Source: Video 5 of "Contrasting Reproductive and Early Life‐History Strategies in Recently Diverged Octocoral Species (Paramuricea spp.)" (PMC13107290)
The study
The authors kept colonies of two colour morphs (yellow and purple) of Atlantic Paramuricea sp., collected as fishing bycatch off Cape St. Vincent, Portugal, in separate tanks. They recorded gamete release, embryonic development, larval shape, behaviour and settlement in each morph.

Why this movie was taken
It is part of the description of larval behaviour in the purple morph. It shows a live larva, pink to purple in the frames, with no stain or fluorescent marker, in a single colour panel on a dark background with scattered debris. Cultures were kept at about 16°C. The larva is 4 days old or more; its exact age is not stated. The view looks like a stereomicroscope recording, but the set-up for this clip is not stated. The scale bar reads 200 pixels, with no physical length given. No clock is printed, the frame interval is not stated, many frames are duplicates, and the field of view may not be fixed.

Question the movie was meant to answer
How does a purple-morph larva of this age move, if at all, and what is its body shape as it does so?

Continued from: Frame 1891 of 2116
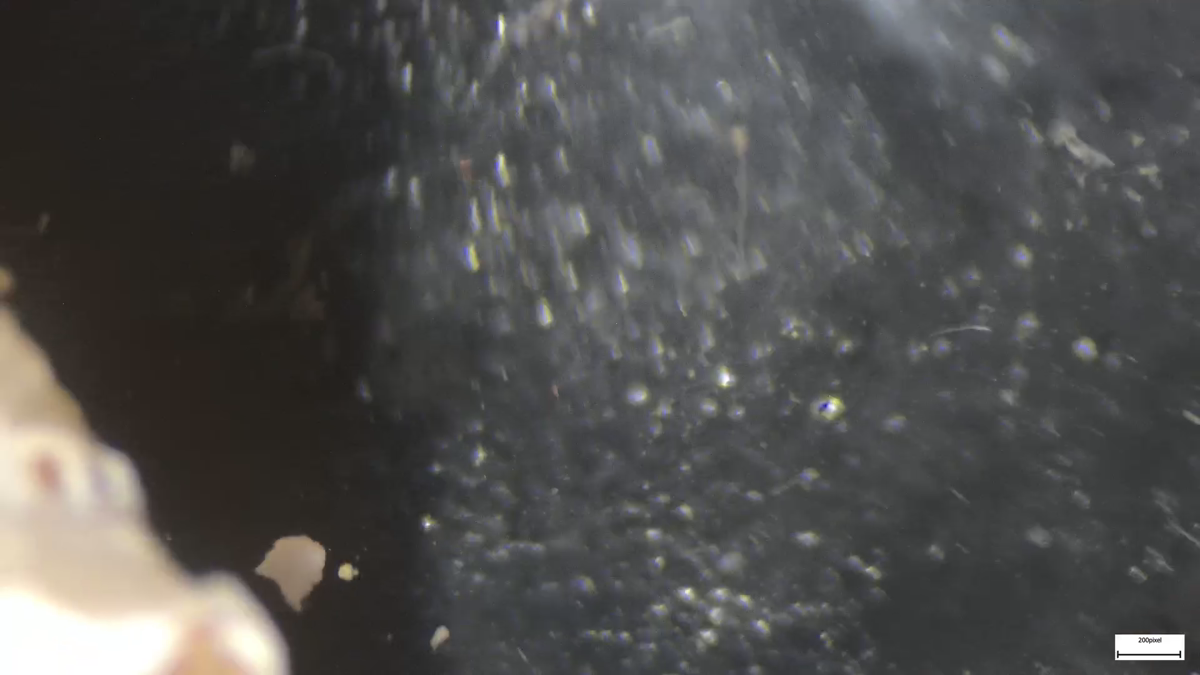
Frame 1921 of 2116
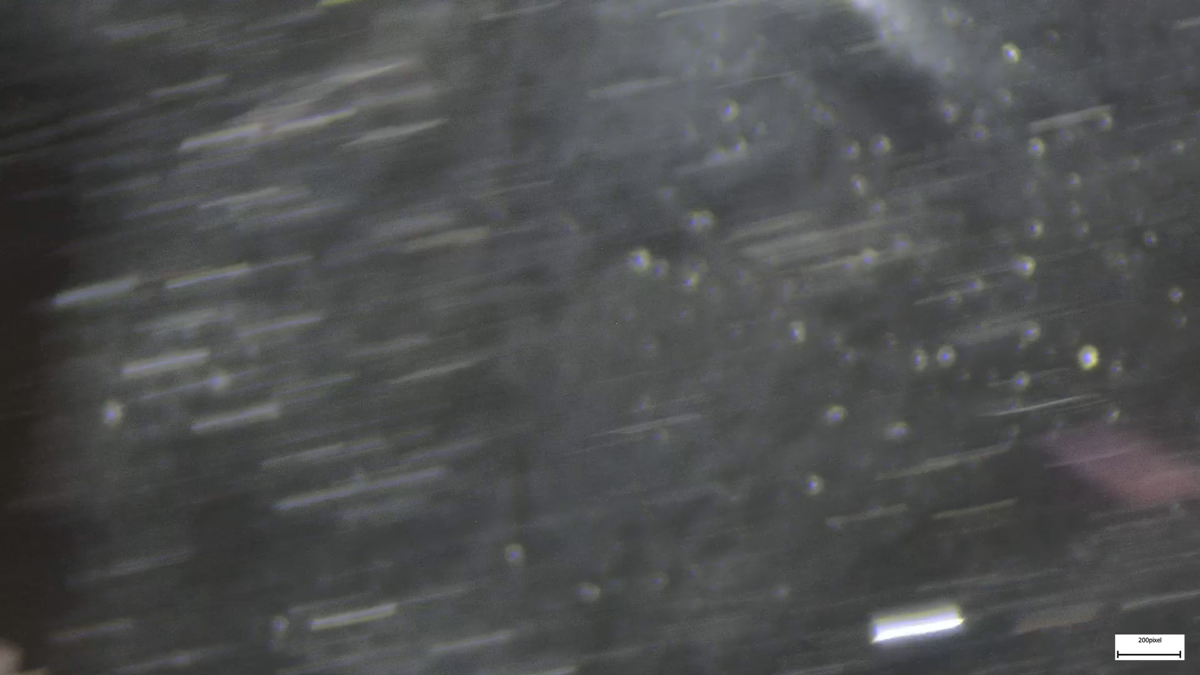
The planula probably comes back into view at the end because the dish is slid again, not because it swims back. A smeared pink-purple body enters at the edge of the field together with a very bright piece of debris, both streaked in nearly the same direction as the surrounding particles. Its colour and this bright neighbour suggest the same larva, although a different one cannot be excluded. The smear and the cut-off outline hide its shape, so bending, contraction and ciliary beating still cannot be judged.

Before that, the dish is nearly still and no larva is visible. The pale mass keeps its lobed outline, with no tentacles or moving polyp recognisable, so settlement is not supported. When the dish moves, this mass and its jagged fragment are displaced with the debris, which confirms that they move with the dish. The round specks stay unsmeared, again fitting a separate layer.

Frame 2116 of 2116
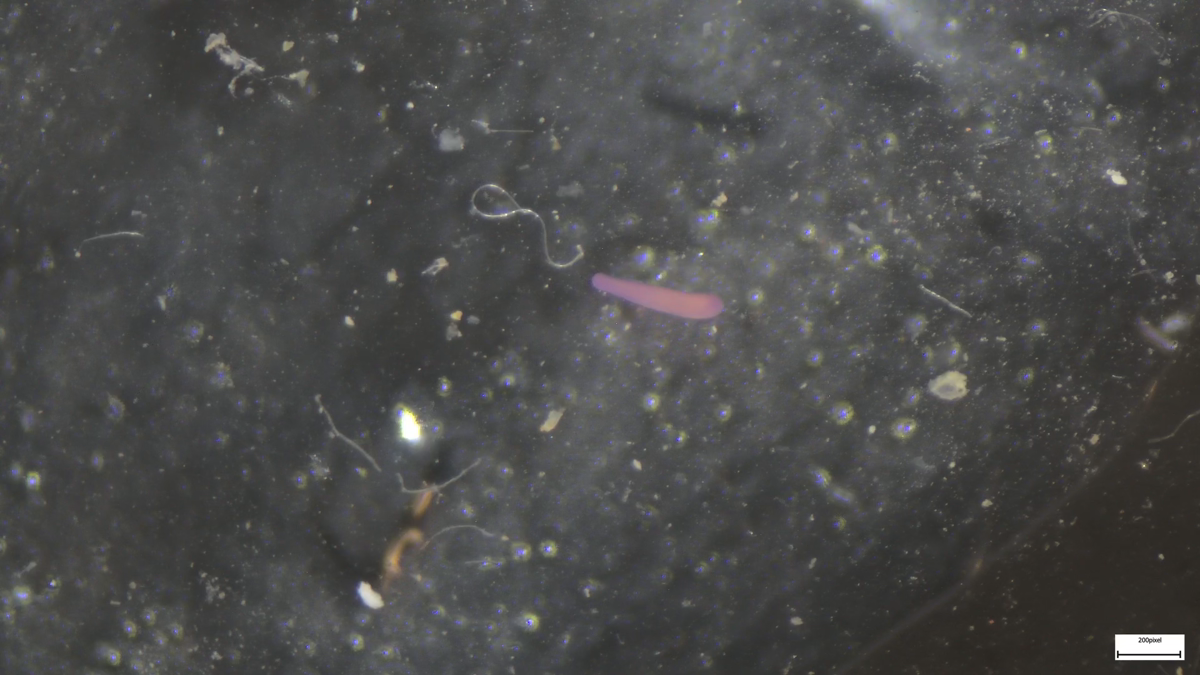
The planula is carried back into view with the same looped strand across its narrow part, so it is the same larva. It lies within a tenth of a body length of its earlier place among the debris, no farther than its slow glide would have taken it. Moving so closely with the debris fits a larva near the dish floor on which that debris rests. It then glides on, broad end first, by about a fifth of a body length.

Around frames 2000 to 2040 the front almost stops while the narrow end keeps drawing forward from beneath the strand's free end. The body becomes about a tenth shorter and slightly broader, so contractile cells probably shorten the trunk while net forward thrust at the front falls. The passing strand, the handling or a spontaneous contraction could be the trigger; nothing here separates them. The front then advances again at close to its earlier pace, with the body still short at the end, as expected if cilia resume or continue their drive.

The heading swings by roughly 10 degrees, with a slight bend concave toward the inside of the turn. The strand holds its shape as the tip leaves it, so the ectoderm did not stick. The dark streak shifts and turns with the larva, as a shadow would, but does not reveal its height.

To the end, this purple-morph larva remains a slender, flexible club that glides and steers, with no visible attachment or metamorphosis.

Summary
This *Paramuricea* planula is a maternally provisioned dispersal stage, as known for octocorals. Unresolved ectodermal cilia probably drive it, while contractile epithelial cells probably bend, lengthen and shorten it. No clock is shown, so times are frame numbers.

The larva moves broad end first. It starts slowly and partly sideways, at about 0.05 body lengths per 100 frames, speeds up three- to fourfold by frame 530, then mostly keeps 0.15 to 0.25. Through frame 1046 it turns about 70 degrees, bending into a crescent and then straightening. From about frame 1051 to 1571 it turns back roughly 40 degrees, first nearly straight and then in a shallow crescent. Meanwhile it rolls slowly about its long axis, by roughly a quarter to a third of a turn by frame 1545. It slides beneath the free end of a looped strand by 1571. Near frames 2000–2040, as its tip leaves the strand, the front pauses and the body shortens by a tenth before the glide resumes, with a small final turn back. Its path totals just over three body lengths. Its scaled length rises by about a fifth from its shortest to its longest, then falls, without a squeezing wave. Jumps near frames 1051, 1226, 1406, 1786 and 1881–1921 are dish or view movements, and several size changes are zoom.

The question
The larva moves by a slow glide, broad end first, with gentle turns to either side, a slow partial roll and one brief pause of the front. Its body is a slender club, roughly four to five and a half times longer than its greatest width, tapering to a rounded tip and changing between nearly straight and a shallow crescent. The paper's 4-day-old purple larva (Video 4) is only a little over twice as long as wide and also leads with its broad end. The movie answers the question clearly for shape, direction and turning: see frames 1–1046 for the first turn, 1051–1571 for the second, and 1571–1881 and 1921–2116 for the later glide and contraction. Propulsion is answered only partly, because cilia are not resolved. Staying in focus with immobile debris, and with it when the dish is jerked, suggests a glide close to the dish floor; *Paramuricea clavata* larvae also stay on the bottom (PMC7581755). Absolute speed, larval size and age are unavailable, and one larva cannot represent the morph.

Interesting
1. The larva turns both ways, and its concave side switches between turns. Surface markings show too little roll between the turns for a half roll to explain the switch, so contraction probably changed sides. Steering may be partly independent of thrust, as muscle and cilia appear to be in *Nematostella* (PMC13499137). I am sure of the turns, fairly sure of the roll, but not of the cause. Side-view tracking, high-speed imaging of cilia and drugs that block contraction would test this.

2. The larva threads under a strand without recoil, visible pulling or sticking, yet shortens as its narrow tip leaves the free end. This may be a touch response, a delayed effect of handling or coincidence. Passage and shortening are well supported; contact is unknown. Touching larvae with clean and biofilmed fibres at known depths, across ages, would show whether responsiveness appears with settlement competence.

3. The narrow, trailing tip looks more purple than the trunk throughout the movie, and in the 4-day-old larva of Video 4; the very front is slightly purpler too. Pigment could be regional, or thinner yolk there could change the tint. The pattern is consistent across focus and zoom, but its cause is unknown. Colour-calibrated imaging, sections and comparison with yellow-morph larvae would test this.

